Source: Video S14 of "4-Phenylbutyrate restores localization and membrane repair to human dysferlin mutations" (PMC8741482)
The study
Dysferlin is a membrane protein involved in repairing the muscle cell membrane; its loss causes muscular dystrophy. The authors test how patient missense mutations affect dysferlin, and test candidate drugs on cells and mouse muscle.

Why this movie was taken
It belongs to a set of laser-wounding assays on extensor digitorum longus (EDL) muscle fibres from wild-type or MMex38 mice (homozygous for dysferlin L1360P), given plain water or 4-PBA (2 mg/mL) in drinking water for 48 h. By file order this is an MMex38 fibre from a mouse given water only; no label confirms this, and the 4-PBA-treated mutant (Video S15) is possible. Green is FM1-43, a normally membrane-impermeant dye in the bath (PBS with 1 mM calcium and glucose), used to follow dye uptake after wounding. The white arrow presumably marks the site hit by the 405 nm laser. Single panel, confocal, room temperature; imaging starts before wounding, 1.1 s per frame, about 3 min. No scale bar.

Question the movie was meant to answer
How does FM1-43 fluorescence inside the fibre change after the laser wound, where, and for how long?

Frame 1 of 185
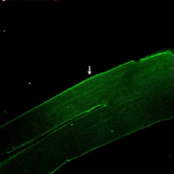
This is skeletal muscle from a mouse EDL, where each long fibre is sealed by a sarcolemma that keeps millimolar bath calcium out of a cytoplasm holding far less. FM1-43 fluoresces strongly only once it enters lipid, so on an intact fibre it marks mainly the outer leaflet; a hole lets it reach the abundant internal membranes, and their brightening then reports the leak. In other work, calcium entering through a wound recruits dysferlin, annexins and vesicles to patch the gap, and dye uptake slows as it closes. The L1360P protein is largely misfolded and degraded, so an untreated mutant, probably the case here, should reseal poorly. The laser is about to test that.

At present the sarcolemma is continuous beneath the arrow, with a thin dye-lined edge and no local accumulation inside, so this is the unwounded baseline. The faint interior signal probably comes from T-tubules, which open to the bath, plus out-of-focus surface membrane, though some earlier dye entry is possible. A membrane-lined cleft runs lengthwise and ends within the tissue: either a split fibre, as dystrophic muscle often has, or two fibres overlapping. A small notch in the edge, away from the arrow, predates the wound.

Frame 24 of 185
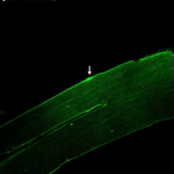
The fibre has been wounded and FM1-43 is now building up at the breach. About 5 s into the movie the laser hit the sarcolemma under the arrow, leaving a small dark spot in and just beneath the edge where dye was bleached or membrane destroyed. The edge regained its original brightness within about 8 s and then overshot, while the cytoplasm just beneath took longer to refill. By about 25 s the wounded edge is roughly twice as bright as the intact sarcolemma on either side. Recovery from bleaching alone should only restore the original level, so dye is probably reaching internal membranes through the hole. Vesicles fusing at the wound, which would expose new lipid to the bath, could add to it.

The accumulation is still growing, so there is no sign yet of a plateau that would suggest resealing. It hugs the surface and stretches along the fibre, while the deeper cytoplasm stays at baseline, probably because membranes near the hole capture the dye first. About 20 s after injury is too early to judge whether repair is defective.

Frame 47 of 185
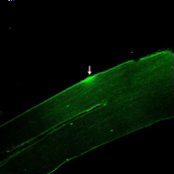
The breach is still admitting dye about 45 s after injury, and FM1-43 has begun working its way into the fibre. The thin surface streak has thickened steadily into a wedge, and from roughly 35 s into the movie a softer halo appears beneath it and deepens. This inward spread weakens the idea that vesicle fusion at the surface explains most of the signal. Dye is probably entering through the hole and binding the sarcoplasmic reticulum, mitochondria and T-tubules nearby, which would make its front slow and steep.

Dye that had already entered could keep spreading after sealing, but here the core enlarges along with the halo, so continued entry is more likely. Some halo may be glow from the bright core. Growth shows no clear slowing, so there is still no sign of a completed seal. Away from the wound the fibre stays near baseline, and it shows no obvious contraction, so the damage remains local.

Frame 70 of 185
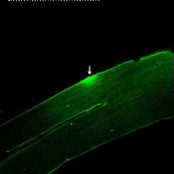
The wound is still leaking about 70 s after injury, and the dye is loading progressively deeper membranes. FM1-43 has turned the shallow wedge into a fan: the bright core has advanced into what was only halo, and a new faint halo lies ahead of it. The fan has nearly doubled in area in 25 s, spreading along the sarcolemma in both directions about as far as it reaches inward, which is just under a third of the way to the cleft. This fits dye filling the binding sites on sarcoplasmic reticulum and other membranes near the hole, then passing to the next ones.

Dye trapped behind a seal should spread while its source dims. Here the core expands and the total load climbs slightly faster than before, favouring continued entry, although the brightest centre is near the display limit.

In other work, wild-type fibres quickly halt dye entry and dysferlin-null fibres do not (PMC3362551). The other fibres recorded in this drinking-water set, probably wild-type and 4-PBA-treated, show almost no accumulation at this time. Continued growth is therefore consistent with failed dysferlin-dependent repair, but wound size and the unconfirmed genotype limit the inference. The cleft and edge notch drift only slightly and together, so any calcium entry has not caused visible contraction.

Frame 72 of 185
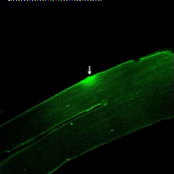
The wounded fibre does not change measurably in these two seconds. The FM1-43 fan keeps its depth and width, and the slight differences along its inner margin are no larger than the flicker between neighbouring frames. So short a pause cannot show that the hole has closed, because the earlier growth was too slow to show in 2 s.

The stillness does support the idea that membranes hold the dye back. A small molecule free in cytoplasm would probably spread over much of a fibre's width in a few seconds, yet after more than a minute the labelled zone still reaches only part of the way toward the cleft. Most of the dye is therefore probably bound to sarcoplasmic reticulum and other membranes near the wound, with little free to move on. There is no sudden burst of entry and no visible contraction, so the injury remains local.

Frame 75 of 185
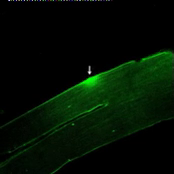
The fibre shifts slightly as a whole over about 3 s, while its wound and internal dye load change only by the small amount expected from steady filling. The edge notch, cleft tip and small bright spots all move by a similar small amount in the same direction, obliquely to the fibre axis, and their spacing is preserved. Sarcomeres shortening around the wound should instead draw these landmarks together, so local calcium-driven contraction is unlikely. Shortening outside the field could be tugging the fibre, but settling of the muscle or stage drift fits equally well.

The FM1-43 fan travels with the fibre, moving slightly past the fixed arrow and keeping its shape. This supports dye held by membranes inside the fibre rather than a cloud in the bath. Small differences in the halo could come from a slight focus change, so by themselves they show neither renewed entry nor sealing. Judging whether the hole has closed needs a longer interval, measured relative to the fibre rather than the arrow.

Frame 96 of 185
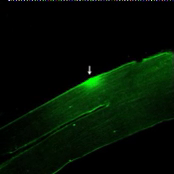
The wounded fibre is still loading FM1-43 about 100 s after injury, with no sign that a finished seal has cut off the supply. Measured against the cleft and small bright spots, to allow for continued slight drift, the strongly labelled fan has grown by roughly a quarter in area in this 23 s and now reaches a little over a third of the way to the cleft. Its total signal has risen by about half, at the same rate as before the fibre shifted. The core brightens and widens as the halo grows, so new dye is probably still entering rather than only spreading from an earlier load.

The fan's inner margin moves only a short distance, because dye captured by successive membranes must fill an ever larger zone before it passes on. A slow front therefore does not mean a closing hole, and the steady rise in total load argues against one. Persistent loading fits the poor resealing expected of an untreated mutant. The fibre keeps its shape, and the spacing of its landmarks shows no obvious local contraction.

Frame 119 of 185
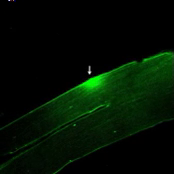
The wounded fibre is still taking FM1-43 into its interior about 125 s after injury, at close to the earlier rate. Relative to the cleft and small bright spots, the strongly labelled zone is about 30% larger than 25 s earlier and reaches about two fifths of the way to the cleft, as membranes that lay in the halo join the core. The total signal has risen by about a third, gradually and with no burst. The near-saturated centre also widens while its surroundings fill, so the hole probably still supplies dye. Redistribution of dye already inside would be expected to dim the centre.

The halo's flank is now more clearly drawn into fine streaks parallel to the fibre axis. Dye is probably filling membranes between the myofibrils, such as longitudinal sarcoplasmic reticulum and rows of mitochondria. The fan as a whole spreads about as far inward as along the fibre, so the myofibrils pattern the dye without strongly channelling it. Deep cytoplasm near the cleft remains close to baseline, and landmark spacing is preserved, so the injury stays local without visible contraction. Two minutes without a plateau strengthens the case for poor resealing, but genotype and treatment remain unconfirmed.

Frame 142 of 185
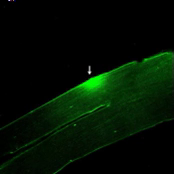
The fibre's wound zone is still gaining FM1-43 about 150 s after injury, at a rate essentially unchanged since the second minute began. Against the cleft and small bright spots, which have hardly moved, the strongly labelled fan is over a fifth larger than 25 s earlier and its front is nearly halfway to the cleft. The gain accumulates gradually, with no burst and no reversal. Streaks beside the core and just under the sarcolemma have also filled, consistent with dye entering membranes between myofibrils.

Dye only redistributing behind a seal should leave the total roughly constant and shrink the bright core. Instead the total rises by about a quarter and the core widens, so the hole probably still leaks. Near-saturation of the centre leaves a partial seal possible. In an assay on myoblasts, a plateau marks repair and an unabated rise marks failure (PMC7432481); by that criterion this fibre has not resealed.

Landmark spacing is unchanged and the surface does not pucker, so no contraction is visible. Calcium entering the wound is probably being pumped and buffered locally, by sarcoplasmic reticulum and mitochondria, although FM1-43 cannot report calcium.

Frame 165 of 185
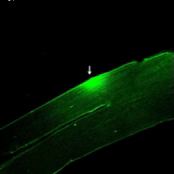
The wounded fibre is still filling steadily about 175 s after injury, with no approach to a steady state. Over these 25 s the strongly labelled fan has grown by about a fifth in area and in total FM1-43 signal, at the same rate as in the previous interval, and its front is now about halfway to the cleft. The streaks between myofibrils on its flanks are better filled. Cytoplasm near the cleft is only slightly above its earlier level, which may be the first dye to arrive or glow from the bright fan.

A hole that had narrowed, or nearby membranes that were almost fully loaded, should both have slowed the rise in total signal, and no such slowing is visible. The simplest reading is a breach that still admits dye nearly three minutes after injury, which fits poor resealing if this is an untreated mutant. Near-saturation of the centre means the load is, if anything, underestimated.

The core has not shrunk or faded, so dye that enters is probably held firmly by membranes. The surface shows no outward bleb or shed membrane, though a small repair patch could hide in the glare, and landmark spacing shows no contraction.

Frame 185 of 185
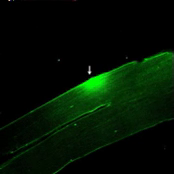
The fibre is still passing FM1-43 inward about 195 s after injury, and the recording ends without a plateau. With the cleft and small bright spots fixed in place, the strongly labelled fan has grown by another 15% or so in area in 22 s, about equally on both flanks, and now reaches more than halfway to the cleft, with its faint halo deeper still. The total signal rises about a tenth more slowly than in the previous interval, a difference small enough to come from the core nearing the top of the display range. The core neither shrinks nor dims.

A persistent leak is the likeliest source, because redistribution of earlier dye should not keep raising the total. Over the whole recording, uptake began slowly, reached a near-constant rate within about a minute and held it to the end, so only about a quarter of the final load was present at 70 s. It stayed between the wounded surface and the cleft. That fits failed dysferlin-dependent repair, but one fibre with unconfirmed genotype and an unmeasured wound size cannot prove it. No contraction or bleb is visible.

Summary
A muscle fibre's sarcolemma keeps FM1-43 outside; through a hole, the dye reaches abundant internal membranes and brightens, reporting the leak. In other work, calcium entry triggers dysferlin- and annexin-dependent patching that limits it. This fibre began with a continuous dye-lined edge. The laser struck about 5 s into the movie, leaving a brief dark spot whose edge refilled within about 8 s and, by about 25 s, was twice as bright as the neighbouring sarcolemma. From about 35 s, dye moved inward; by 75 s it formed a fan with a bright core and a soft halo. Dye probably bound sarcoplasmic reticulum, mitochondria and T-tubules, which would keep its front slow and steep. The total load then kept rising at a nearly constant rate to the end, about 200 s, with no plateau. It stayed between the wounded surface and the cleft, with no visible contraction or bleb. An unabated rise with a widening core is best explained by a hole that still leaks, as expected of an untreated mutant.

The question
Intracellular FM1-43 rises at the laser site, first along the sarcolemma and then as a fan spreading about equally inward and along the fibre. After the brief bleach it never falls during the roughly 195 s recorded after injury. Only about a quarter of the final gain is present at frame 70 and about three quarters at frame 142; the rate hardly changes, apart from a dip of about a tenth in the last 20 s that near-saturation could explain. By the end the strongly labelled zone reaches more than halfway to the cleft, while cytoplasm beside the cleft has risen only slightly. Whole-fibre drift from about frame 72 means growth must be judged against fibre landmarks. The three other fibres in this set, probably two wild-type and one 4-PBA-treated mutant by file order, fill late and weakly, with under a tenth of this fibre's strongly labelled area at the end. The contrast supports, but does not prove, the untreated-mutant assignment. Sealing time cannot be given because no seal is seen.

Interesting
1. The dye front has fine streaks parallel to the fibre axis (frames 142 and 185), following a faint texture present before wounding, yet the fan is not strongly elongated along the fibre. Membranes between myofibrils may take up dye without channelling it far. The streaks are visible, but this cause is only moderately likely. Co-labelling sarcoplasmic reticulum and mitochondria, or comparing a soluble dextran, would test it.

2. The edge notch interrupts the dye-lined sarcolemma before wounding, yet gathers no dye over about 200 s. It is therefore probably a sealed indentation or old scar rather than an open hole. I am fairly confident there is no large leak, but unsure of its origin. A z-stack with laminin and sarcolemma labels would show whether membrane lines it.

3. Fibre landmarks drift together with their spacing preserved to within about 2%, so the persistent leak causes no obvious local contraction despite millimolar bath calcium. Another fibre of the set bends late in its recording, so movement of that size would have been seen. Local buffering could confine calcium, or the contractile apparatus could be unresponsive. Absence of large shortening is fairly certain; the reason is a guess. Calcium imaging with sarcomere-length tracking, with and without blocked calcium uptake into stores, would distinguish these.

